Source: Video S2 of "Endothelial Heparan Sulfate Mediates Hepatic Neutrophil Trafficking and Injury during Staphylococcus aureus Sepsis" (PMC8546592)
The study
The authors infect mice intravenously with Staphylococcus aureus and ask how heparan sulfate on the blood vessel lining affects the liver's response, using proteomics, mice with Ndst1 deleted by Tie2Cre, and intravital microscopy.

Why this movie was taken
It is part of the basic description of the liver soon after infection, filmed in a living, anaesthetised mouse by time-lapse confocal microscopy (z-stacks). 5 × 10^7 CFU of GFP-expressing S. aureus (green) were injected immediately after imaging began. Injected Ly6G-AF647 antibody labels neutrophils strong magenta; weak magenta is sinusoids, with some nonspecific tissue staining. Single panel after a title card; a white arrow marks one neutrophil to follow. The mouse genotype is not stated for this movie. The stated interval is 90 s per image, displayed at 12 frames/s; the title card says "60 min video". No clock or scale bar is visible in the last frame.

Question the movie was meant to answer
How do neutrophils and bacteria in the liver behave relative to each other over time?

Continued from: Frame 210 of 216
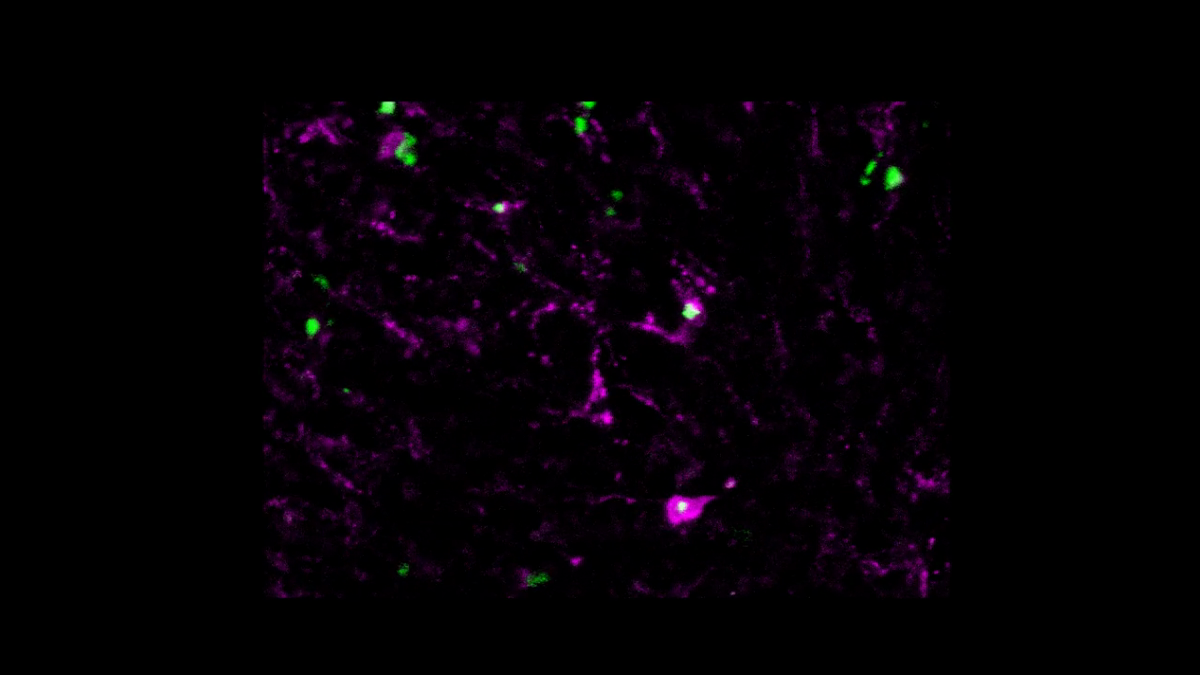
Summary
Liver sinusoids slow the blood so that resident and mobile phagocytes can remove bacteria. Times assume 90 s per z-stack, counted from the first visible image, which already contains bacteria. They are uncertain: 37 stacks make 54 min, not the stated 60, and a companion movie shows 30 stacks in a stated 23 min. Over the first stack only about a third of GFP foci kept their places; from about 3 min about three quarters did from one stack to the next, so passing bacteria gave way to held ones, probably in unlabelled Kupffer cells or on endothelium. At about 3 min the marked neutrophil met a GFP focus, and by 4.5–6 min its Ly6G signal had closed around it. The neutrophil then advanced with the focus in steps, leaving Ly6G-positive material behind. At about 30 min it entered a crossing sinusoid, where a second neutrophil may briefly have overlapped it, then alternated front protrusion with rear contraction. It was broad and nearly stationary by about 54 min, with the focus still inside. At a second bacterial group, Ly6G stayed close from about 6 min onward without clear transport. A second neutrophil carried off a focus at about 46–53 min. Other neutrophils passed through, most lasting one stack.

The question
The movie answers partly. Some neutrophils took up bacteria and kept crawling: the marked cell met its focus at frame 128, surrounded it at 130–132 and carried it through 201, including a turn near 171. A second cell and its focus moved together at 198–208. Other neutrophils passed without visible bacteria, and many bacterial foci stayed put.

Capture specifically from flowing blood is not shown. The first focus appeared between stacks, and the second had been stationary for about 42 min beforehand. Identity is uncertain at 142–174, where cells may have separated, joined or overlapped. Whole-field signal fell until about 195 and recovered within one stack, so dimming in that period does not show killing. Sealed phagosomes, killing and how common capture is remain unknown, and the title card states the authors' conclusion.

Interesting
1. Neutrophils may collect bacteria already held in the vessel. The second carrier's focus kept its place from the first image until a neutrophil reached it, and neutrophils kept contacting the second group. Other work holds that neutrophils do not directly catch circulating bacteria, whereas Kupffer cells do (PMC4389265). This could be handover from Kupffer cells or endothelium. Moderate confidence for pickup, low for the source. Test: label Kupffer cells (F4/80) and endothelium (CD31), image faster, and deplete Kupffer cells.

2. GFP stayed visible in the crawling neutrophil for about 50 min and was nearly back to its starting level after the field recovered. The bacteria might survive and be spread, or GFP might outlast dead cells. High confidence for persistence, low for survival. Test: use pH-sensitive and pH-stable reporters, sort the carriers and plate live bacteria.

3. Ly6G-positive material stayed largely fixed behind the carrier from about 30 min, although part of its apparent shortening was lost signal. It could be an adherent second neutrophil or a shed remnant that marks the route. High confidence that it stayed, low for its identity. Test: use a neutrophil reporter with a nuclear dye, a membrane dye and integrin or CD44 blockade.

